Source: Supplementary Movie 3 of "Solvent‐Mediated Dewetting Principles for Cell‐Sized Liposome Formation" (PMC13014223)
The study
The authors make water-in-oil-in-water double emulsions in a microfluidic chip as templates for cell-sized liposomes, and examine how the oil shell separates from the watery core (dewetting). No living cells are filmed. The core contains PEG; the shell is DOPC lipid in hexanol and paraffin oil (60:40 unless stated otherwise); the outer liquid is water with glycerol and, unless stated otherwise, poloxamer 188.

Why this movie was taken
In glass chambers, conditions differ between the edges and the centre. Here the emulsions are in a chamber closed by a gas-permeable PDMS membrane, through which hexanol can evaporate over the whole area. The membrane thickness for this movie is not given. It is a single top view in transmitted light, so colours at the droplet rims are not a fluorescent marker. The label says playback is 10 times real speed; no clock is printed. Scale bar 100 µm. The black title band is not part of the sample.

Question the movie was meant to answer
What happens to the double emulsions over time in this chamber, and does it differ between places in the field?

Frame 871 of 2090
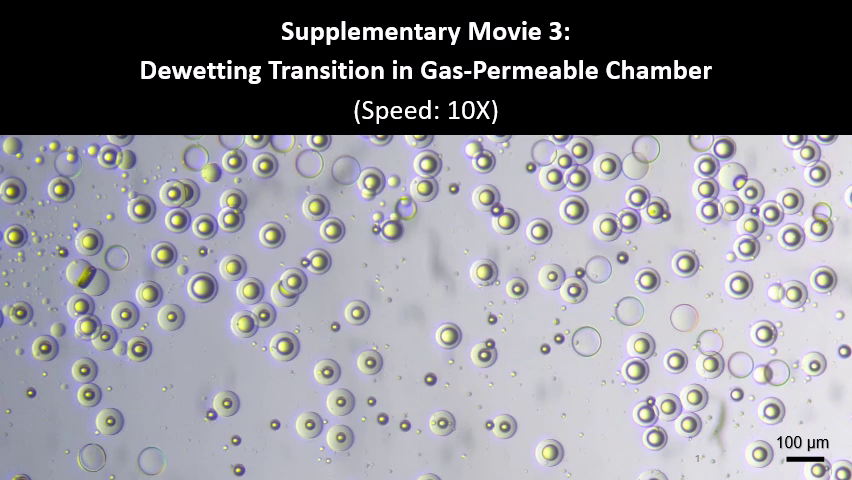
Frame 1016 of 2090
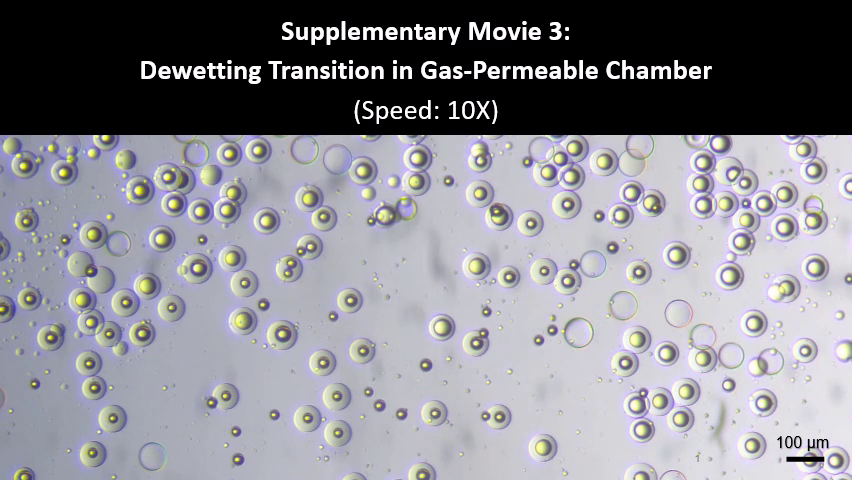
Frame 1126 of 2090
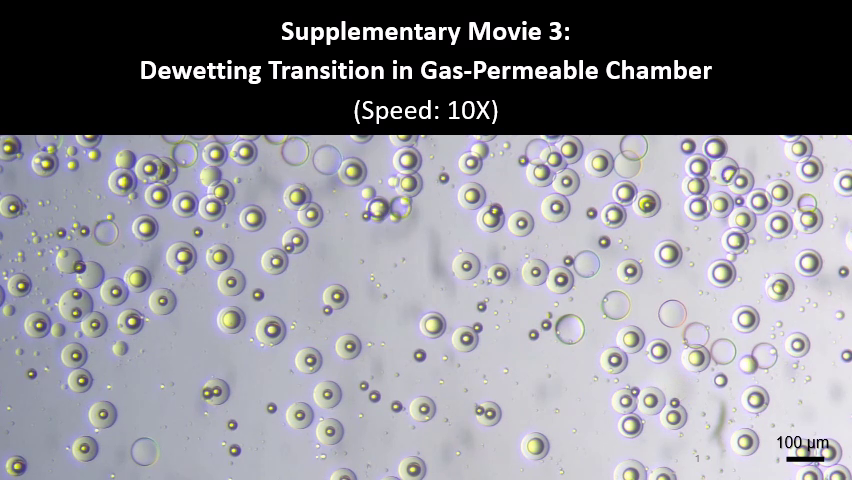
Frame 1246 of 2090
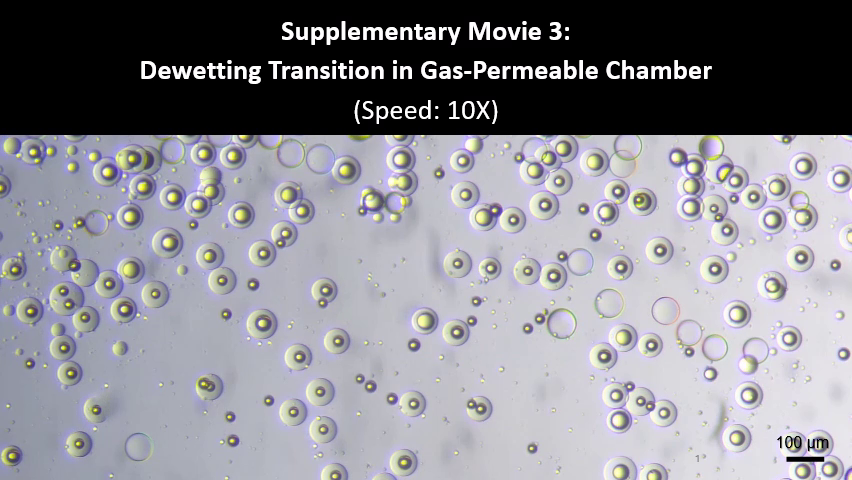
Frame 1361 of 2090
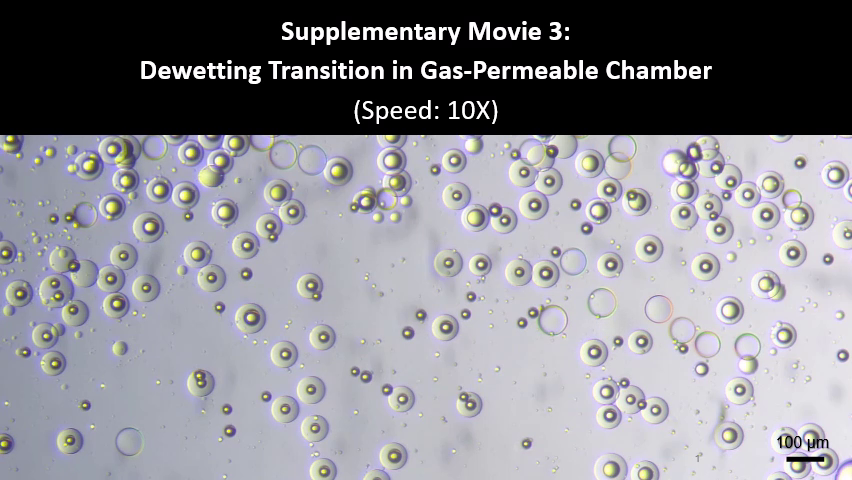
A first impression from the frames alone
Oil apparently switches between a small dark bead and a wide pale body. Seen: near frame 769 a dewetted emulsion overlaps the holdout; by 829 a small dark drop is there, and by 871 a pale body roughly twice as wide lies in its place. The pale body widens again after a neighbour's disruption (1302 to 1361), persists, then vanishes as a wide body between 1952 and 2011, leaving a smaller oil patch on an emulsion. Note 9 records another pale droplet collapsing and regrowing. A doubled width would mean about eight times the volume if both were spheres, so a change of shape or entry of water is more likely. Inference: the oil may spread on PDMS or glass and later bead up. If caps also touch that wall, the broad-to-compact cap snap could be detachment from the wall rather than a change at the core.

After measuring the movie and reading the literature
Freed oil sticks to and leaves chamber wall
In this movie three oil bodies, at least one of them left by a burst liposome precursor, switch between a compact bead and a wide flat lens that stays in place, most likely because the oil wets the chamber wall, lets go and wets it again.

The observation is real, and a third site was found. In the upper left, a partly dewetted emulsion is intact at frame 805 and has lost its watery core by 809, leaving a dark oil bead. From about 829 to 901 the same bead flattens into a pale body about twice as wide. It is drawn into a crescent when an emulsion overlaps it near 1273, respreads by about 1365, and retracts again at 1985-1993. A lower-right body beads up four times and respreads each time. A body at the right edge beads up at 609-613, respreads, and beads up again at 733-737. That is eight retractions at three sites. Origin from a rupture is seen only at the first.

The flat state is best read as oil wetting a wall. Lens 1 moves 0.9 px while 61 oil-capped objects move a median 16 px, and residue is left at old footprints. In Movie 4, with liquid driven through a PDMS chamber, 17 of 18 fixed bodies are unchanged while other objects stream past. No side view exists, so wall contact is inferred; PDMS rather than glass is a guess.

What pulls the oil off the wall is not known. An emulsion touches the lens at six of eight retractions, and the other two are cut by the frame edge. Two results go against contact as a trigger: the Movie 4 bodies saw 276 touching or crossing episodes without beading, and the lower-right lens stays spread under a holdout at 1165-1345. Movie 4 was filmed at 1 h and some crossings are at other depths, so a special role for contact early on is possible but unproven.

The reader's further idea, that broad-to-compact cap changes are detachment from the wall, is not supported. Speed is the same before and after 61 automatically found cap-size drops (p = 0.96), and the paper's Fig. 3 and Fig. S7 show the change happening on the liposome.

The paper counts ruptured emulsions as loss, and its Fig. 3a includes such a pale body unlabelled. The passages read do not mention oil wetting the chamber. Free oil drops after rupture are known from PMC13102286. What remains new is the repeated bead-lens switching, an ordinary wetting effect in a new setting. Its practical use is to keep such bodies from being counted as emulsions. A side view, dyed oil and a hydrophilic chamber would settle it.

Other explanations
1) Cap snaps on emulsions are also wall detachment: 0.05. Broad-capped emulsions drift freely; in 61 automatically found cap-size drops median speed was 9.3 before and 8.8 px per 100 frames after (Wilcoxon p = 0.96; steps not each checked by eye). Fig. 3a,b and Fig. S7 (PDMS chamber) show the pocket changing on the liposome.
2) Free sphere taking up water: 0.04. Against: reversal within 4-8 frames, pinning, residue.
3) Unrelated droplet from another depth: 0.02. Against: growth in place in consecutive decoded frames.
4) Oil spreading on a neighbouring emulsion's skin: 0.1. For: oil does sit on emulsions at 1273-1301 and 1993-2037. Against: lenses stay when emulsions leave and under flow.
5) Focus change: 0.01. Neighbours in the crop keep their look.

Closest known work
Nearest opened: PMC13102286 (by word search). Rupture during octanol double-emulsion dewetting leaves free-standing octanol droplets, and PDMS wettability is controlled. Same: rupture frees oil. Left as new: freed oil flattening in place and switching repeatedly between bead and lens, not in the passages found.
PMC4735860 (opened by word search): downstream PDMS is coated with PVA to prevent liposome adsorption, and earlier budding needed emulsions to stick to a surface. Differs: no bead-lens switching in the passages found.
PMC6444978 (abstract only): hydrophobic PDMS hinders oil-in-water droplets; PVA remedy.
PMC11618511 (abstract only): PDMS-glass double-emulsion device avoiding selective surface treatment.
PMC11546604 (abstract only): simulated oil attachment to and detachment from solids.

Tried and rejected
Splices as cause: none at the events. Cap snap as wall detachment: no speed change over 61 snaps. Contact as a general trigger: not supported in Movie 4. Automatic count of all lenses in this movie: failed, since it mostly returned holdouts and missed the known upper-left lens, so no total is given. Volume conservation from segmented area: inconclusive. First snap-tracking script gave no output and was rewritten. The small 'fixed' reference bead moved from about 1097, so it serves only before then. Literature check limited by the call budget.

